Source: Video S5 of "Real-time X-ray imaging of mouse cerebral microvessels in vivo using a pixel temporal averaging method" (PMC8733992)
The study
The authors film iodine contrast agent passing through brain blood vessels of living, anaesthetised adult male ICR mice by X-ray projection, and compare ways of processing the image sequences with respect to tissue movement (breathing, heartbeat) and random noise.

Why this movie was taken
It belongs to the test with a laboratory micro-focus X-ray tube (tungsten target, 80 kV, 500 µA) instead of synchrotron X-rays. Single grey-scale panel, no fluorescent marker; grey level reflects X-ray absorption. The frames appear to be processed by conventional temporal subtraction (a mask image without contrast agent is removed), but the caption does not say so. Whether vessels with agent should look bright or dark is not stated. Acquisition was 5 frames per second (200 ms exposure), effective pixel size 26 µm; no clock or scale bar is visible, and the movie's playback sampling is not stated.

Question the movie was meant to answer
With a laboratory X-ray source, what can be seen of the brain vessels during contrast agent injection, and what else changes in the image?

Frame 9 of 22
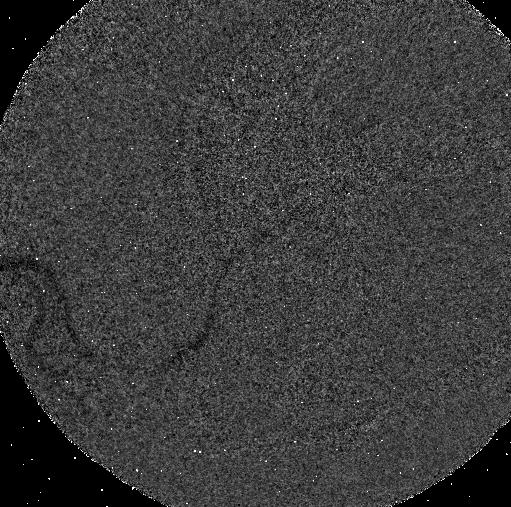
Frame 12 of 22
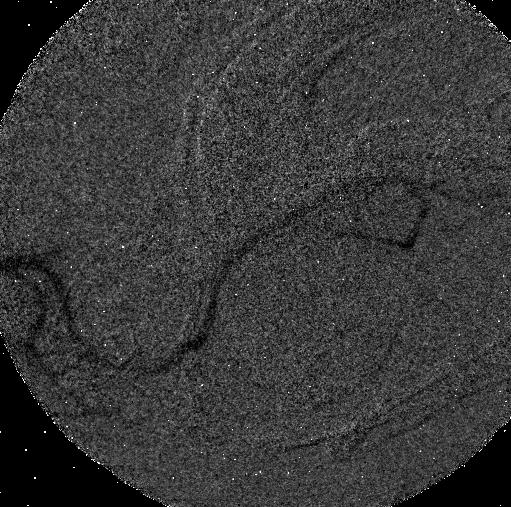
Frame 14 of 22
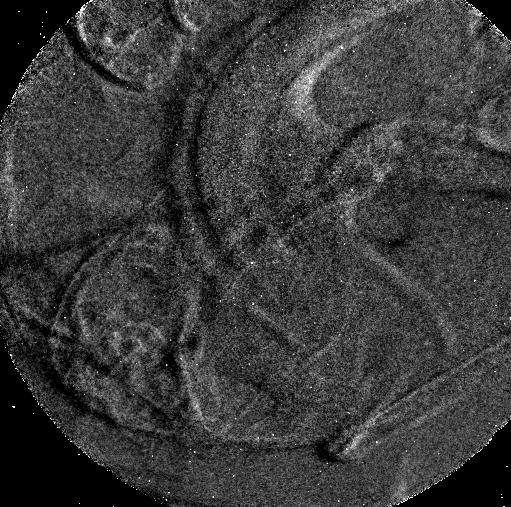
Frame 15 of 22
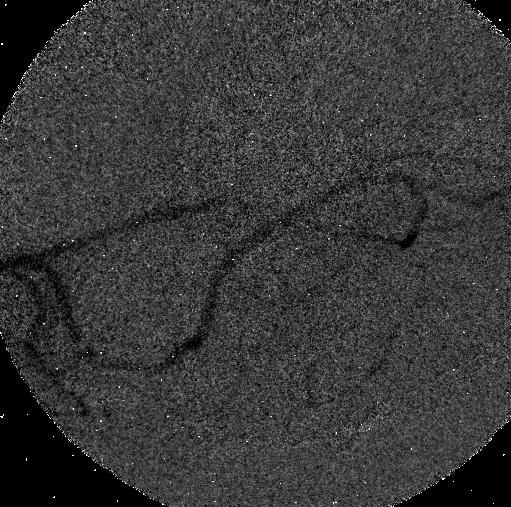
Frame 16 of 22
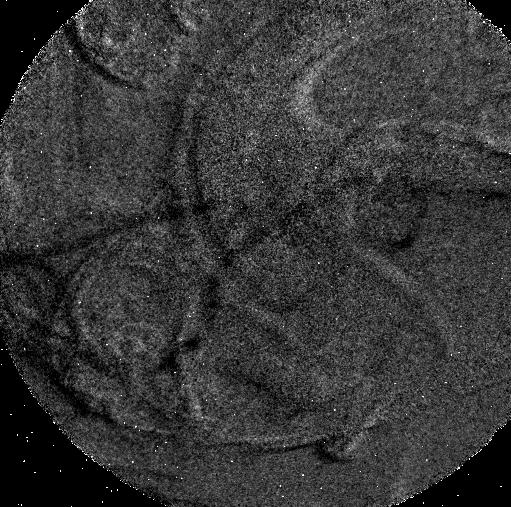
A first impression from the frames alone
The straighter limb fills about 0.8-1 s after the looping limb from an apparently shared stem. Seen: the looping limb is plain from frame 9 and near full darkness by frame 11, but the straighter limb first appears as a stub at frame 13, reaches mid-head by about frame 15 and runs further by frame 18. Agent was therefore already at the stem when it failed to enter visibly. Inference: streaming at a branch point, or opposing unlabelled blood from the other carotid and vertebral arteries through the circle of Willis, may keep agent out until injection pressure or arterial tone changes. If the straighter limb is the internal carotid, brain supply would lag extracranial supply.

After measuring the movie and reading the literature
Straight head artery fills after its looping neighbour
In the one contrast injection filmed, agent fills a looping artery past the mouse's ear first and enters a straight artery along the skull base about 3.7 movie frames later (about 0.75 s if every acquired frame is shown), although both seem to leave one stem; the cause was not tested.

What could not be tested comes first: one injection in one mouse, seen in one projection, without flow direction, ligation or a second rate. The order of filling is measured; vessel names and cause are inferred.

Two arteries leave what looks like one stem at the field edge. One loops round the ear capsule to the orbit; the other runs straight along the skull base. In the single injection showing this fork (1 of 1), the loop fills first. In motion-free frames, half-maximum contrast comes at frame 8.6 in the proximal loop and 10.4 at its far end, but 12.4 in the first millimetre of the straight limb. That is about 3.7 frames, or 0.75 s if every acquired frame is shown. In frames 9-12 the straight limb is indistinguishable from shifted control lines, though it later fills fully. A front then leaves the stem, with a trace at frame 12 and the full 4 mm by frame 14-15.

Five fine distal vessels fall into two sets. Three, including the straight limb's continuation and an arc over the cranial field, fill only after it. Two, including a dorsal arc, fill with the loop. This fits an internal carotid proper (straight) and a pterygopalatine/stapedial branch with a meningeal offshoot (loop). But if the early dorsal arc is cortical, the loop feeds brain too. Brain darkening speeds up after the straight limb fills, yet so does the orbit, and one of two controls drifts, so darkening does not settle identity. An overlapping vessel from another parent remains possible.

The paper places the catheter tip at the carotid bifurcation. Agent may first take the extracerebral branch while unlabelled blood occupies the brain-bound limb. The stem plateaus near the switch. Its dark column also widens toward the straight limb near the fork, but overlap would look the same. Back-pressure through the circle of Willis and side-by-side streaming cannot be separated.

The paper reports no filling order. Fig. 8, opened in all panels, shows single images with both limbs filled. S6 is the same injection, and S1 and S3 lack the fork, so there is no independent repeat.

The kind is known: rat angiography found reliable pterygopalatine but intermittent intracranial filling from proximal injections and invoked streaming. Mouse and rat infusion protocols close or bypass that branch. What is left as new is a timed late entry within one mouse injection. Matched curves at several rates, with and without pterygopalatine ligation, would decide.

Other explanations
1. Straight limb has another parent (external carotid/maxillary or a contralateral vessel) and overlaps the stem in projection: about 25%. For: single projection; catheter enters by the external carotid; ventral course; the early dorsal arc. Against: front starts at the visible stem; the late distal arcs lie over the cranial field. Not excluded.
2. Parallel streaming versus back-pressure from the circle of Willis: sub-cases of the best reading, not separable; the stem-width test is ambiguous.
3. Plain slow transit in the straight limb: about 12%. For: front is slow at first. Against: no signal even at its mouth during f9-11, then over 110 px fill in about one frame.
4. Tone change or spasm: below 5%; calibre could not be measured.
5. Motion, display or frame-order artefact: below 3%. Still frames 9-13, 15, 18, 21 and null lines agree; frame 22 is outside the interval.

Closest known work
Nearest: PMC4015060 (opened), rat iodine subtraction angiography. Injection in the cervical internal carotid proximal to the pterygopalatine branch reproducibly fills that branch but the intracranial carotid only intermittently and weakly; slow injections stream mostly extracranially. Same: agent, fork, preference, streaming explanation. Left as new: a timed late entry within one injection, in one mouse.
PMC6212512 (opened, passages): mouse; pterygopalatine and external carotid ligated and infusion rate tuned by MRI. No fork imaging.
PMC3854714 (opened, passages): rat; pterygopalatine occlusion or a special needle steers injection to brain. No timing.
PMC11563556 (opened, passages): mouse stroke model; blocking pterygopalatine flow reduces collateral flow. No filling order.

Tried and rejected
- Rebuilding S6 as a weighted sum of S5 frames: poor fit (residual 0.46-0.87).
- S1 onset: large artery about frame 22, separate tangle about frame 27 (10% level), some 0.15 s apart at 30 frames/s; no shared fork, so not a repeat.
- Regional darkening as proof of which limb feeds brain: not specific, so no longer used as proof.
- Automatic fine-vessel finding gave few usable vessels; replaced by traced paths with shifted nulls.
- Stem width as a streaming test: ambiguous.
- Searches on reversed rodent carotid flow and mouse stapedial anatomy gave no useful rodent paper.

